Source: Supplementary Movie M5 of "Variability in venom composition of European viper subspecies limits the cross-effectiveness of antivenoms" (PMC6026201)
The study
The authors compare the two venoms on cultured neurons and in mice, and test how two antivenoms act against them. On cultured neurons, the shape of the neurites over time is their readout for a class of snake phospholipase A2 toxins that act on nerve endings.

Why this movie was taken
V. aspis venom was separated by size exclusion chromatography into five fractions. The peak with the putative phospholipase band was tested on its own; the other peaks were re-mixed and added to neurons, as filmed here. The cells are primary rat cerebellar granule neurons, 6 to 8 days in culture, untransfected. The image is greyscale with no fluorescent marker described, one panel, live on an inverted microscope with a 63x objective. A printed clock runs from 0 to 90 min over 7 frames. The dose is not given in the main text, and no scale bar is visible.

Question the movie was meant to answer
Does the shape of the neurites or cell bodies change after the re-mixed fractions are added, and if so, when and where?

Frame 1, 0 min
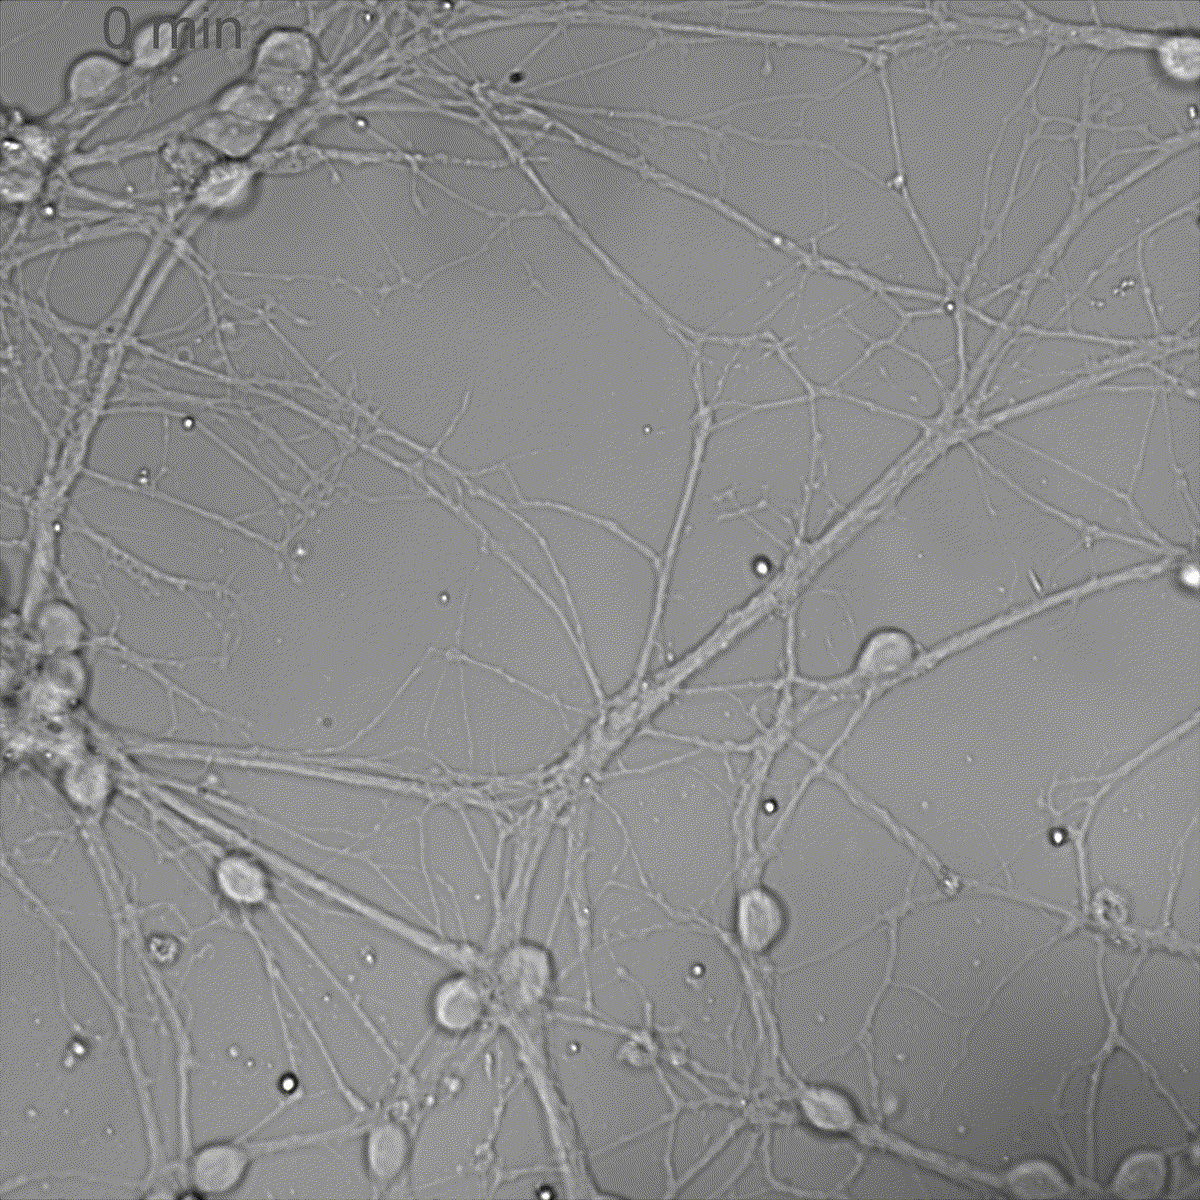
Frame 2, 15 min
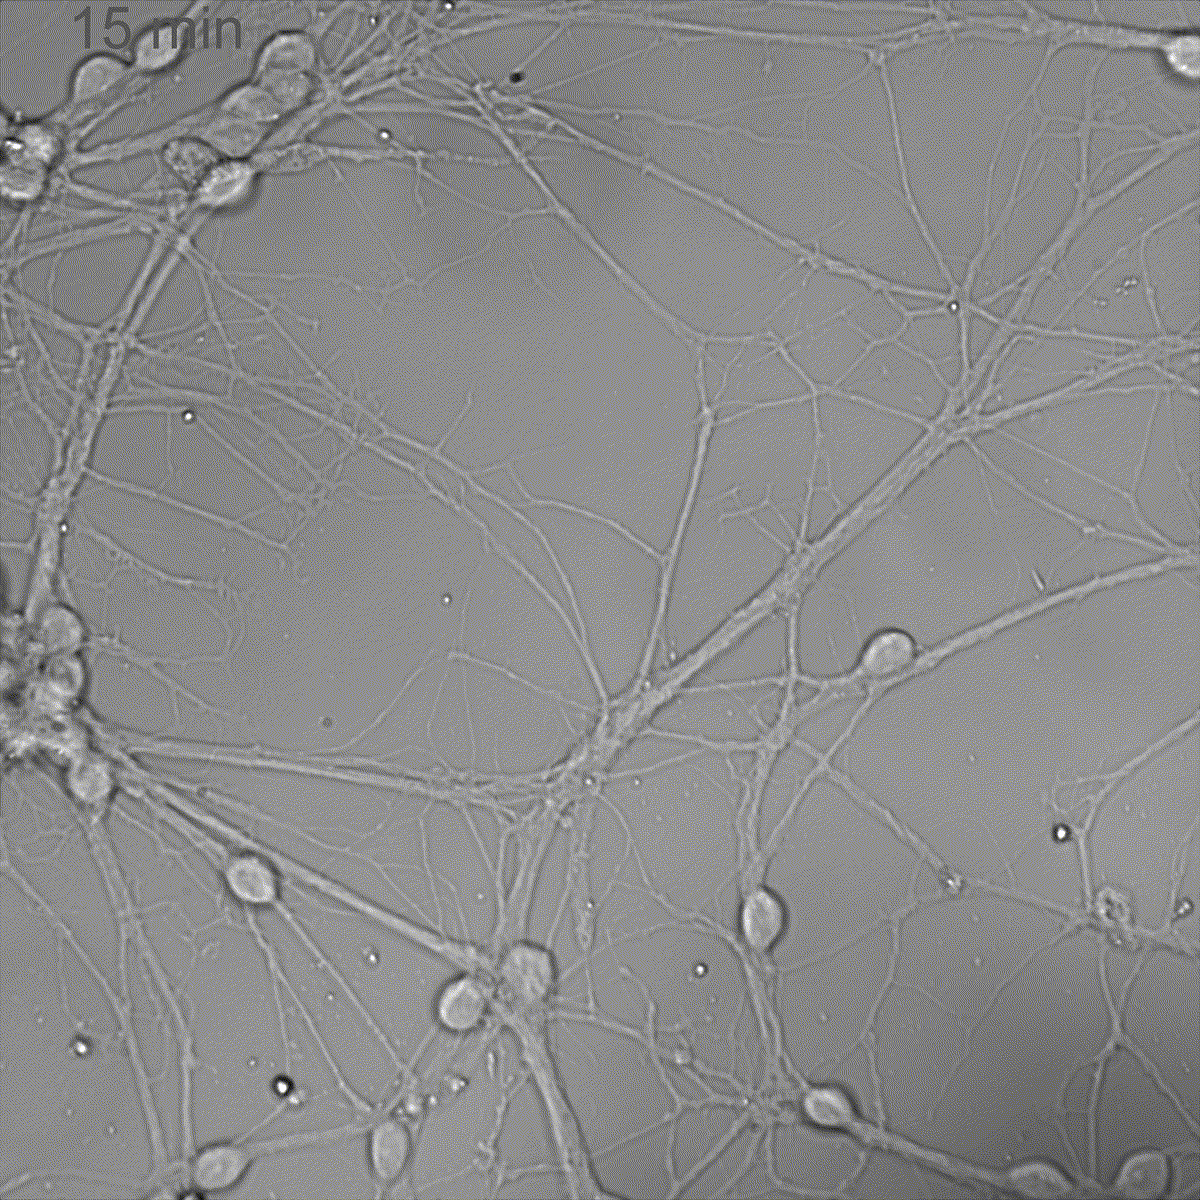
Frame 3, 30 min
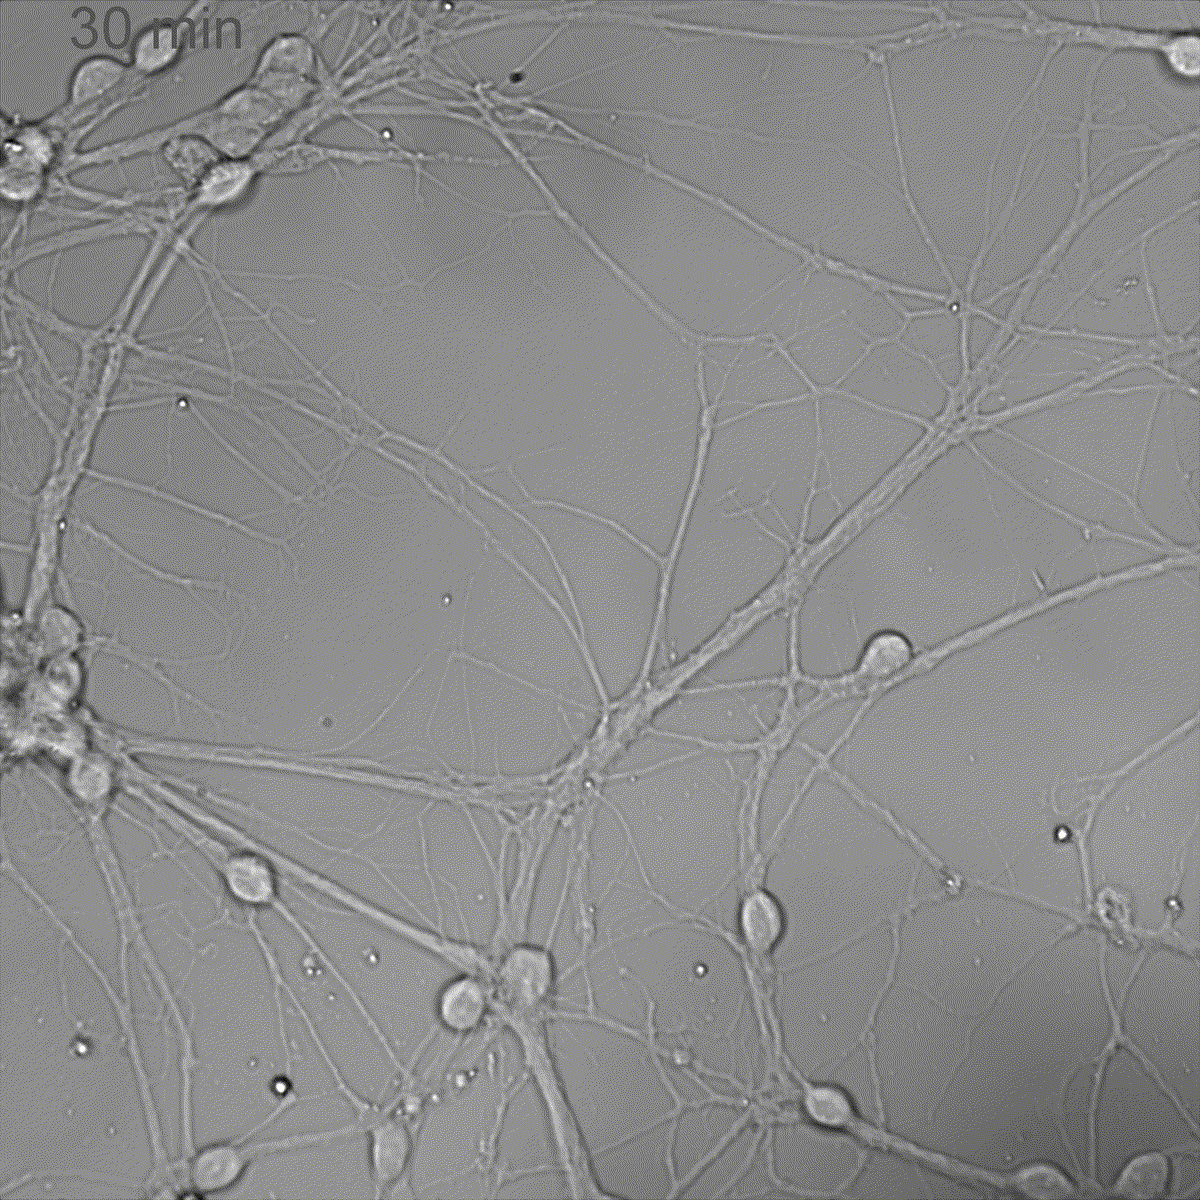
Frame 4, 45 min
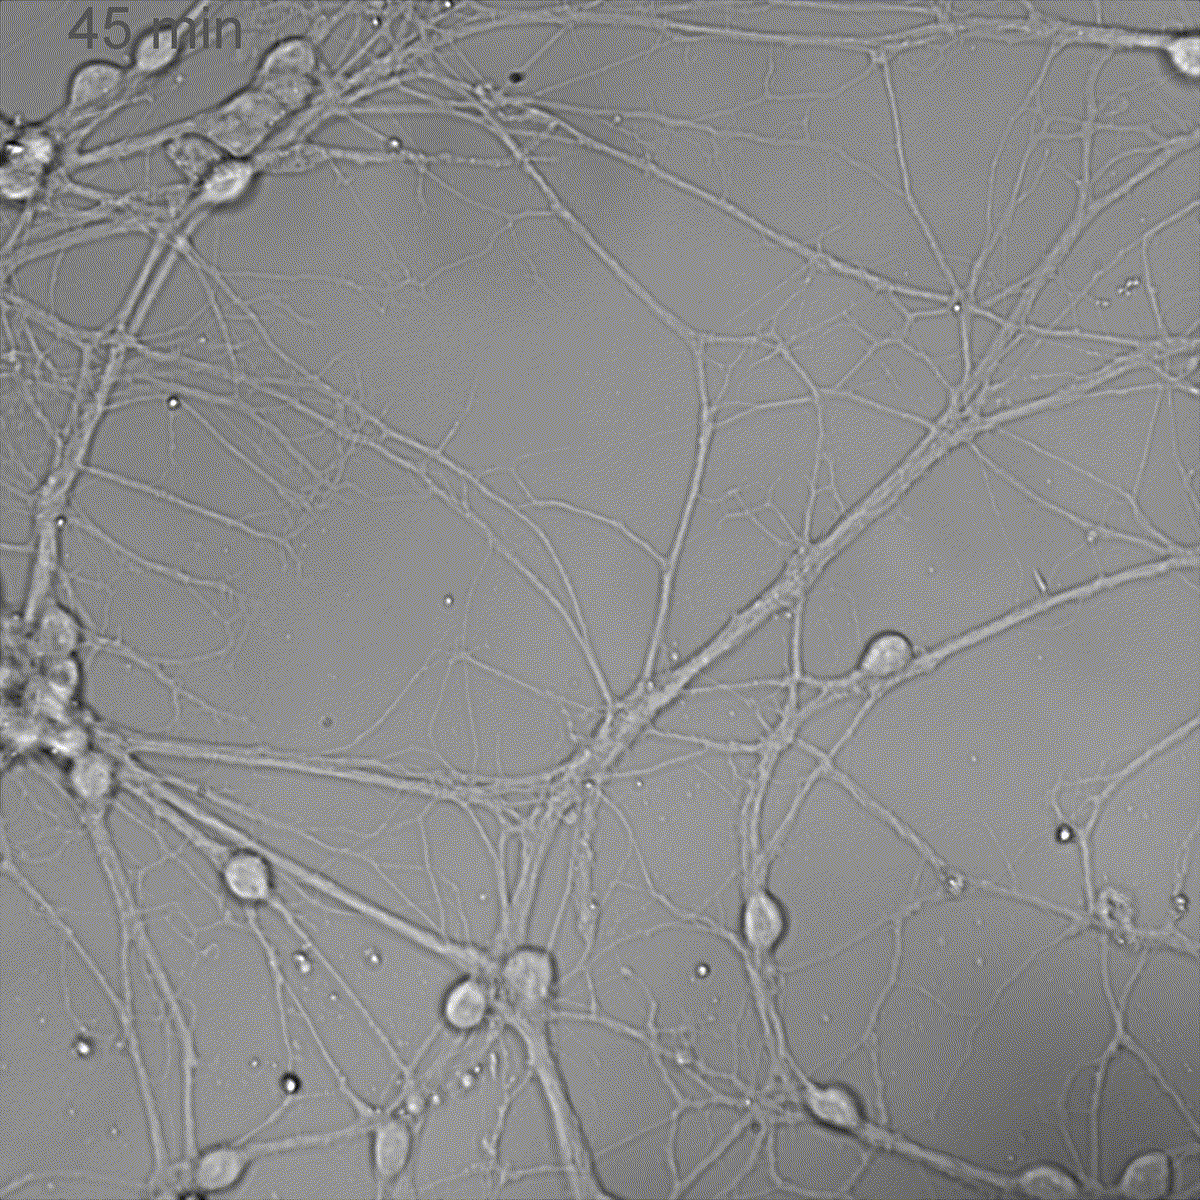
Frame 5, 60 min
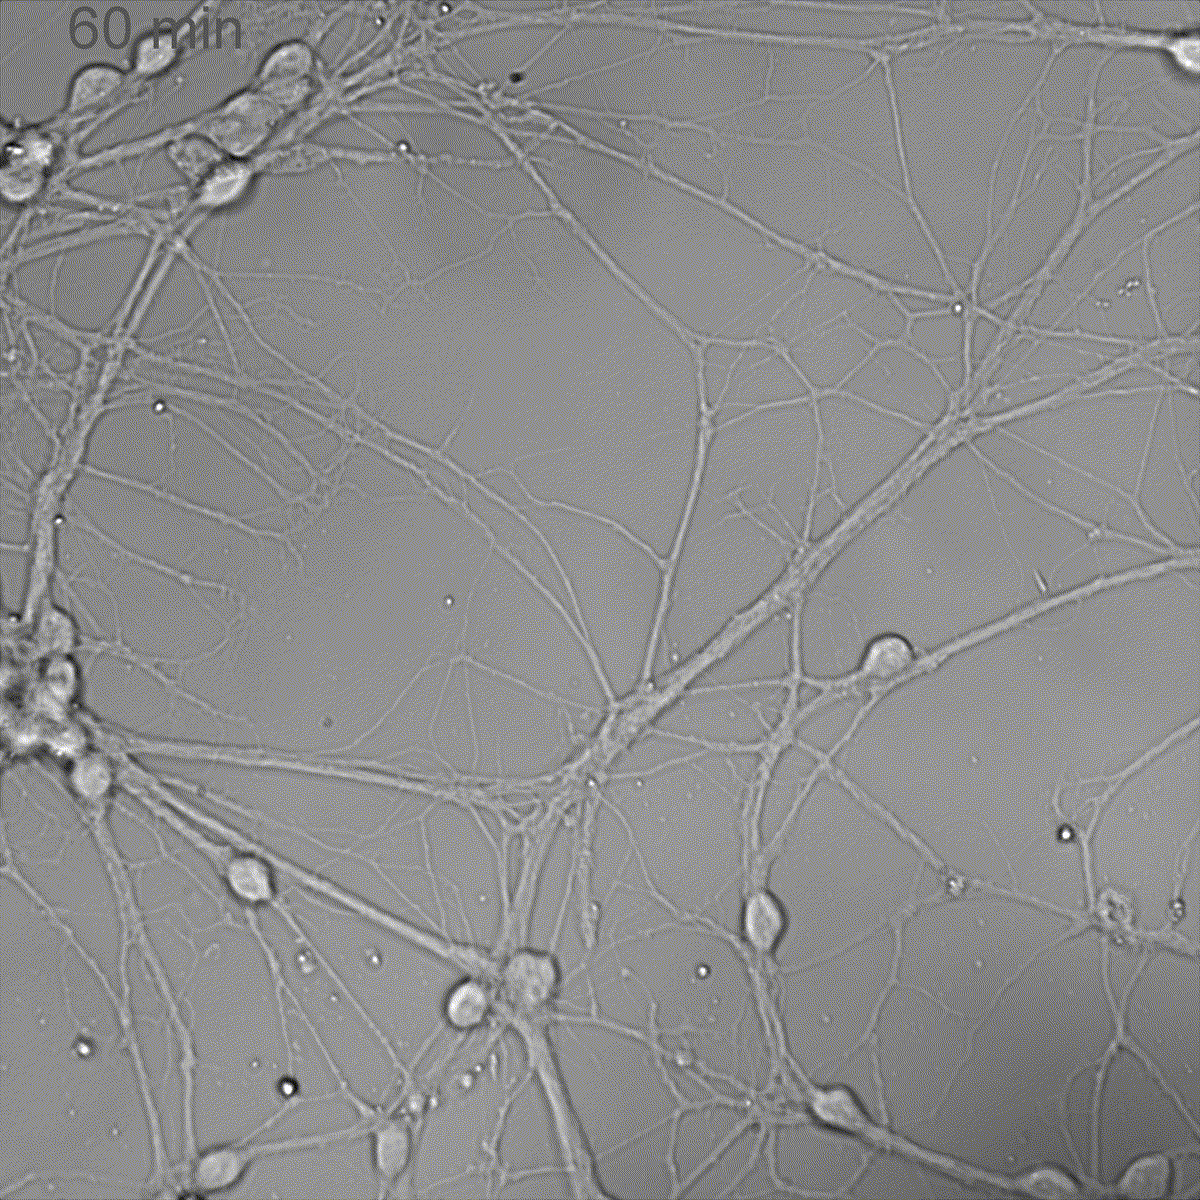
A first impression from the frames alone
Cell bodies contract steadily while neurites neither bead nor retract. Seen: seven separate somata followed in the notes fall to a median of about 68% of their starting outline by 90 min, at a nearly even pace, and become brighter with darker rims. Fascicles stay taut, fine branches stay slender, and loose refractile beads keep their size, so focus is an unlikely cause. The companion movies reportedly show a similar contraction together with beading, so the two changes can be separated. Established: neurons lose volume in hyperosmotic medium or through net potassium and chloride loss, and outline area also falls when a soma rounds up. Inference: a slow process shared across conditions, such as medium concentrating during recording, acts on the somata, and the toxin-specific beading is added to it. This matters because soma shrinkage could be mistaken for venom toxicity. No untreated movie is described, so the cause is open.

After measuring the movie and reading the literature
Neuron cell bodies shrink in every venom movie
In five movies of neurons given snake toxins or venom fractions, 59 of 60 measured cell bodies shrank over 60 to 90 minutes, including those in the two movies where the nerve fibres stayed smooth, so most of the shrinkage is not a sign of the fibre-beading toxin; its cause is untested because no untreated movie exists.

No untreated movie exists, so the cause of what follows is open.

The neurons given the re-mixed V. aspis fractions do shrink at the cell body. All 10 of 10 measured somata lost outline, to a median 65% by 90 min at the inner edge, or 73-76% at the dark rim. Both axes shorten by about a fifth with no change of aspect, so in the image plane they are not rounding up. None of four ghost bodies shrank by more than 5%. Loose beads roughly keep their dark rings, although their bright cores shrink somewhat, so slight refocusing adds to the effect without explaining it.

The fibres stay largely intact. Round bright spots off the somata do not rise above the starting count here, but rise about two- to threefold in the three beading movies. Nine widths keep a median of .97. One side process does collapse to a club-ended stump.

Across the paper's five movies, 59 of 60 somata shrank by more than 5%. Median area at 60 min was .74 here, .80 with beta-bungarotoxin, .75 with V. aspis venom, .82 with V. berus venom and .75 with the PLA2 fraction. Two of these five movies show little or no beading, so soma contraction does not require the beading toxin. But the separation is not perfect: by two of three edge definitions the beading movies shrink a few percent more (.76 vs .80; .77 vs .83), by the third not significantly. With one movie per condition, this could be a small toxin effect or movie-to-movie variation. Whole V. aspis venom also adds true rounding.

The first reader suggested concentrating medium. That remains possible. It would have to be strong if volume really fell by 40-50%, which is extrapolated from area, and bundles would be expected to thin. The Methods offer another shared step: complete medium was replaced by KRH with 5 mM KCl. Granule neurons are often grown in 25 mM KCl, and this switch repolarises them. Slow KCl and water loss would follow in principle, but that is inference; the growth medium here is not stated and volume was not measured. I give this about 40%, evaporation 30%, toxicity of the additions 15%.

The paper reports no bulging in this condition and prints this movie's first and last frames but I found no mention of soma size. Neuronal shrinkage after ionic or osmotic change is ordinary. What remains is a caution that soma size in this assay should not be read as PLA2 toxicity without a vehicle movie.

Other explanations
1) Evaporation concentrating the medium, about 30%. For: steady pace to 90 min in M5 and M3, all movies affected. Against: if volume really fell 40-50%, osmolarity would have to at least double (inference); M4 flattens after about 60 min; bundles keep width (.97), a weak test because of inter-axon space. Osmolarity and humidity were not found in the passages read.
2) Toxicity of the added materials, about 15%. For: no vehicle control; slightly more shrinkage in beading movies. Against: M5 lacks the PLA2 peak at 0.25 ug/ml, yet ends as small as M3 with 35 ug/ml whole V. berus venom.
3) Focus drift, about 5% as main cause; may add some percent (bead cores shrink, rims darken). Against: three edges agree, ghosts do not shrink, 5 movies would need the same drift.
4) Rounding up: not in M5, M1, M3 (aspect not falling); contributes in M2 (1.20>1.07) and slightly M4 (1.14>1.10).
5) Light or temperature stress on the stage, about 10%; cannot be separated.

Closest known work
Nearest opened: PMC7343937 (passages): rat granule neurons at 6-8 days, 25 to 5 mM KCl switch; lowers calcium and mitochondrial potential and leads to caspase-3 activation. Same cells, perhaps the same switch; no soma size in the passages read. PMC7644884 (passages): theory of apoptotic volume decrease, potassium loss versus cytoskeletal compression; same kind of shrinkage, no granule neurons. PMC4876115 (passages): toxin bulges along granule-neuron neurites; no soma volume. PMC6200395, PMC6435201: abstracts only. What is left as new: only that soma shrinkage accompanies this bulging assay with or without bulging.

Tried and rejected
Uncorrected tracking lost cells in M2 and M3 because of stage jumps; replaced by drift-corrected tracking. M1 cell a failed (outline on a clump) and was dropped. One run gave no output. First bead/ghost crops were misplaced and redone. My first version said shrinkage was nearly the same with and without beading; a check shows a small edge-dependent excess with beading, so this is narrowed. Searches found no direct report of this background. Not done: neurite widths in other movies, blind manual outlines, third-axis volume.

